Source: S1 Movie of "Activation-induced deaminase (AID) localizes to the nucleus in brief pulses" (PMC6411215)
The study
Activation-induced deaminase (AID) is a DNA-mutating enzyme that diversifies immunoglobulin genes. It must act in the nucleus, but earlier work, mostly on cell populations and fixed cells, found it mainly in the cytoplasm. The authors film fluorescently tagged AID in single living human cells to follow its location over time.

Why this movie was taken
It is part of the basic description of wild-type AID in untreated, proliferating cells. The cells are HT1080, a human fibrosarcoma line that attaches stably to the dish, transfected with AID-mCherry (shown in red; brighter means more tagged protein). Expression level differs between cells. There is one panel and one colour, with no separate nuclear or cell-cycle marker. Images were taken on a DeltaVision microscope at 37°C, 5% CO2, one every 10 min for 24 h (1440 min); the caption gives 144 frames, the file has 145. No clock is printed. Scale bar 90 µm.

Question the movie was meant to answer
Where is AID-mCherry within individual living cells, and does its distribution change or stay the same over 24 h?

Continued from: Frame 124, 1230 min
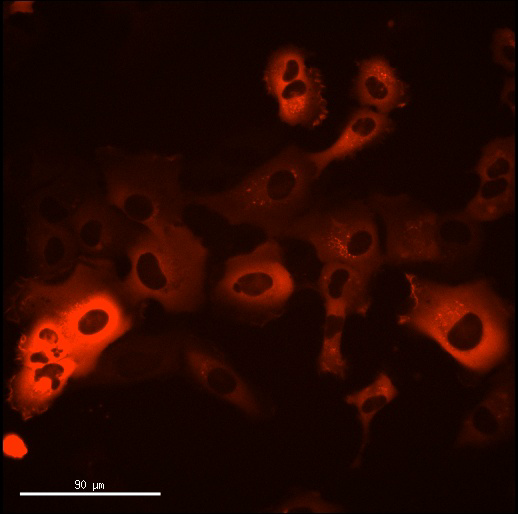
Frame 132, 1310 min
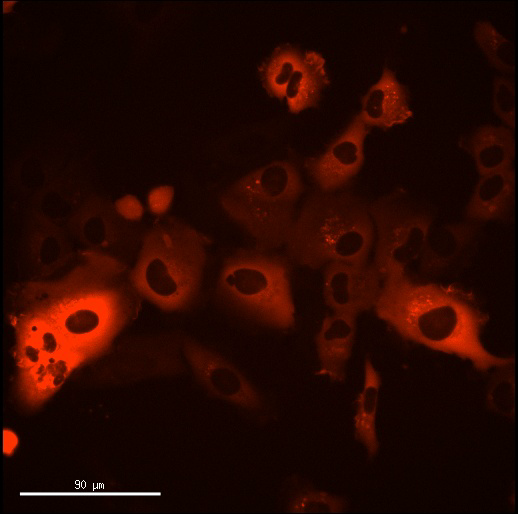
AID-mCherry enters the nucleus of another cell through mitosis, in the spread cell just above the broad one left of the central cluster. The cell draws in its spread edges by 1260 min around a smaller, still dark nucleus, which is gone by 1270. It stays compact through 1300 and is two separate round daughters at 1310. Neither shows a dark nucleus yet, as expected so soon after division.

To the right of the punctate cell, the nucleus filled at 1230 is still indistinct through 1250, but excludes AID by 1260 to 1270 and stays dark and pinched through 1310. This further recovery without division supports transient interphase entry; strain alone evidently does not keep the nucleus open. The dim cell fills at 1270, is dark by 1290 and fills again at 1300 to 1310.

The large lower-right cell meets the cluster by about 1300, loses its leading ruffles there and ruffles elsewhere, consistent with contact inhibition of locomotion, while its nucleus stays dark.

The seam between the lower-left bright cells is no longer visible, so fusion is possible again, although overlap and saturation could hide it.

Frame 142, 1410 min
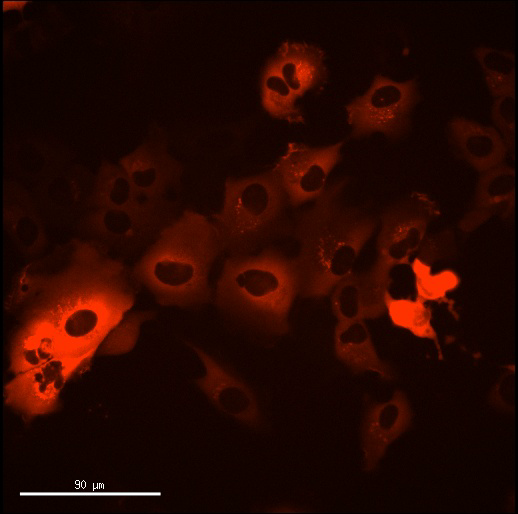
AID-mCherry loses its nuclear barrier to mitosis in the large lower-right cell. The nucleus is dark at 1310 min, then smaller and less dark at 1340 as the cell contracts, and indented at 1350, either from early AID entry or from thicker cytoplasm around it. By 1360 the cell is a saturated body on retraction fibres with no visible nucleus. It remains round through 1390 and is two daughters by 1400, too bright and compact at first to judge exclusion.

A dim cell right of the pinched-nucleus cell divides almost in step: its nucleus is dark at 1350 and gone by 1360, it is round at 1370 to 1380, elongates at 1390 and is two separate daughters by 1400, without clear nuclei at 1410. The dim cell beside the lower-left ruffled cell may be entering mitosis, having contracted by 1400 to 1410 with no visible nucleus, but it has not divided. The spread cell's daughters, round at 1310, have spread and both exclude AID by 1410, the expected early G1 recovery.

The pinched nucleus shows no clear further loss, and the elongated cell leaks only faintly, at 1330 and 1360. A dark seam returns among the lower-left bright cells from about 1340 to 1350, weakening the fusion reading, though AID-free compartments on both sides leave delayed cleavage possible.

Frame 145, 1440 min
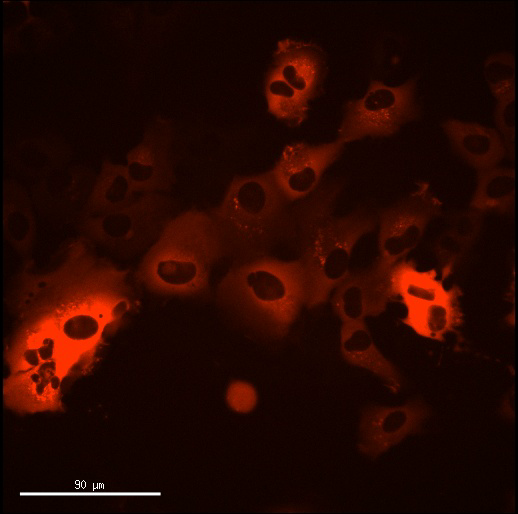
AID-mCherry is caught entering and leaving the nuclear space at opposite ends of mitosis as the movie closes. In the bright lower-right daughters, still compact at 1410 min, a nucleus shows in the lower one by 1420 and in both by 1430, and both are darker by 1440 as the cells spread. The dim daughters beside the pinched-nucleus cell keep the same schedule, with dark nuclei by 1430 to 1440. Exclusion thus returns within about 30 to 40 min of division at very different expression levels, fitting envelope closure with renewed export and retention, though flattening adds contrast. The bright daughters press together again, with no visible seam.

The spindle cell at lower centre does the reverse: its nucleus is dark until 1420, gone by 1430, and the cell is a sphere by 1440. Mitotic entry is likely, but the movie ends before division. The dim cell beside the lower-left ruffled cell is now obscured by it, so its fate is unresolved.

Other clear nuclei still exclude AID. Over 24 h, cytoplasmic residence is therefore the default, interrupted by mitosis and by brief interphase episodes in some cells; whether those reflect transport pulses or envelope rupture remains open.

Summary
AID location reflects a balance: other work shows nuclear import opposed by CRM1-dependent export, cytoplasmic retention and nuclear degradation [PMC2907397]. Here the balance lay strongly toward the cytoplasm. At 0 min every clear nucleus was dark, in dim and bright cells alike, and exclusion persisted through crawling, contact and most nuclear deformation.

Mitosis interrupted it repeatedly. Cells rounded, lost their dark nucleus and divided, as in the lower-right spindle cell (130–190 min), the central cell (190–250), the cell above the large lower-right cell (810–860) and the large lower-right cell itself (1360–1430). AID probably mixed in passively once the envelope opened. Dark nuclei usually returned within about 20–40 min of division, then enlarged as the daughters spread.

Some nuclei also filled repeatedly without division: the dim lower-left cell (about ten times, for example 220–230, 280–290, 380–390, 620 and 1060–1070), the elongated cell left of the central cluster (580–590, 680, 720, 770, 820, 870–880, 1010–1020, 1050, 1140), partly its broad sister (640, 690, 870), and a cluster cell (950–970, 1160–1190, 1230–1250). Nuclear AID rose from about 0.3–0.5 of the cytoplasmic level to near equality or slightly above, usually within one 10-min frame, and fell again in 10–40 min.

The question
AID-mCherry is mainly cytoplasmic in individual living cells, and this default holds over 24 h, but it is not constant. The frames at 0, 250, 570, 1100 and 1440 min show widespread exclusion. The movie answers clearly for this steady state, and well for mitosis, where entry, division and re-exclusion can be followed (for example 110–190 min). It also shows that brief interphase entry happens and recurs in some cells. It does not show how: with no nuclear marker it cannot separate import pulses, export lapses and envelope rupture, and thickness or overlap can mimic the fainter fillings. It cannot show whether nuclear AID mutates DNA.

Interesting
First, interphase filling recurred in particular nuclei, two with small dark side lobes, one pinched, one smooth. In HT1080 cells nuclear blebs are persistent rupture sites [PMC13761373], so weak envelopes may rupture and reseal, or transport may pulse. The paper's movies with nuclear mKO2-CDT1 give mixed evidence: in one S2 cell the nuclear marker fell by about 10–40% at each filling and then recovered, as rupture predicts, but in one S3 cell AID filled the nucleus at 30 min with no marker loss. I am fairly sure of the recurrence, not the cause. Imaging a nuclear reporter with AID every minute would test it.

Second, a bright lower-left cell stayed spherical from about 190 to 670 min, pinched into two lobes at 690, then blebbed, re-spread and showed several AID-free compartments through 1440 min. This could be mitotic arrest and failed division leading to a multinucleated state, possibly promoted by high AID. Confidence is moderate, since vacuoles could contribute; histone H2B-GFP and expression-matched controls would test it.

Third, daughters regained exclusion quickly, even at high expression. Export may restart early, or closing envelopes may simply keep AID off chromatin. The timing is fairly secure, the mechanism unknown. Leptomycin B added at anaphase, or an export-deficient AID, would distinguish these.

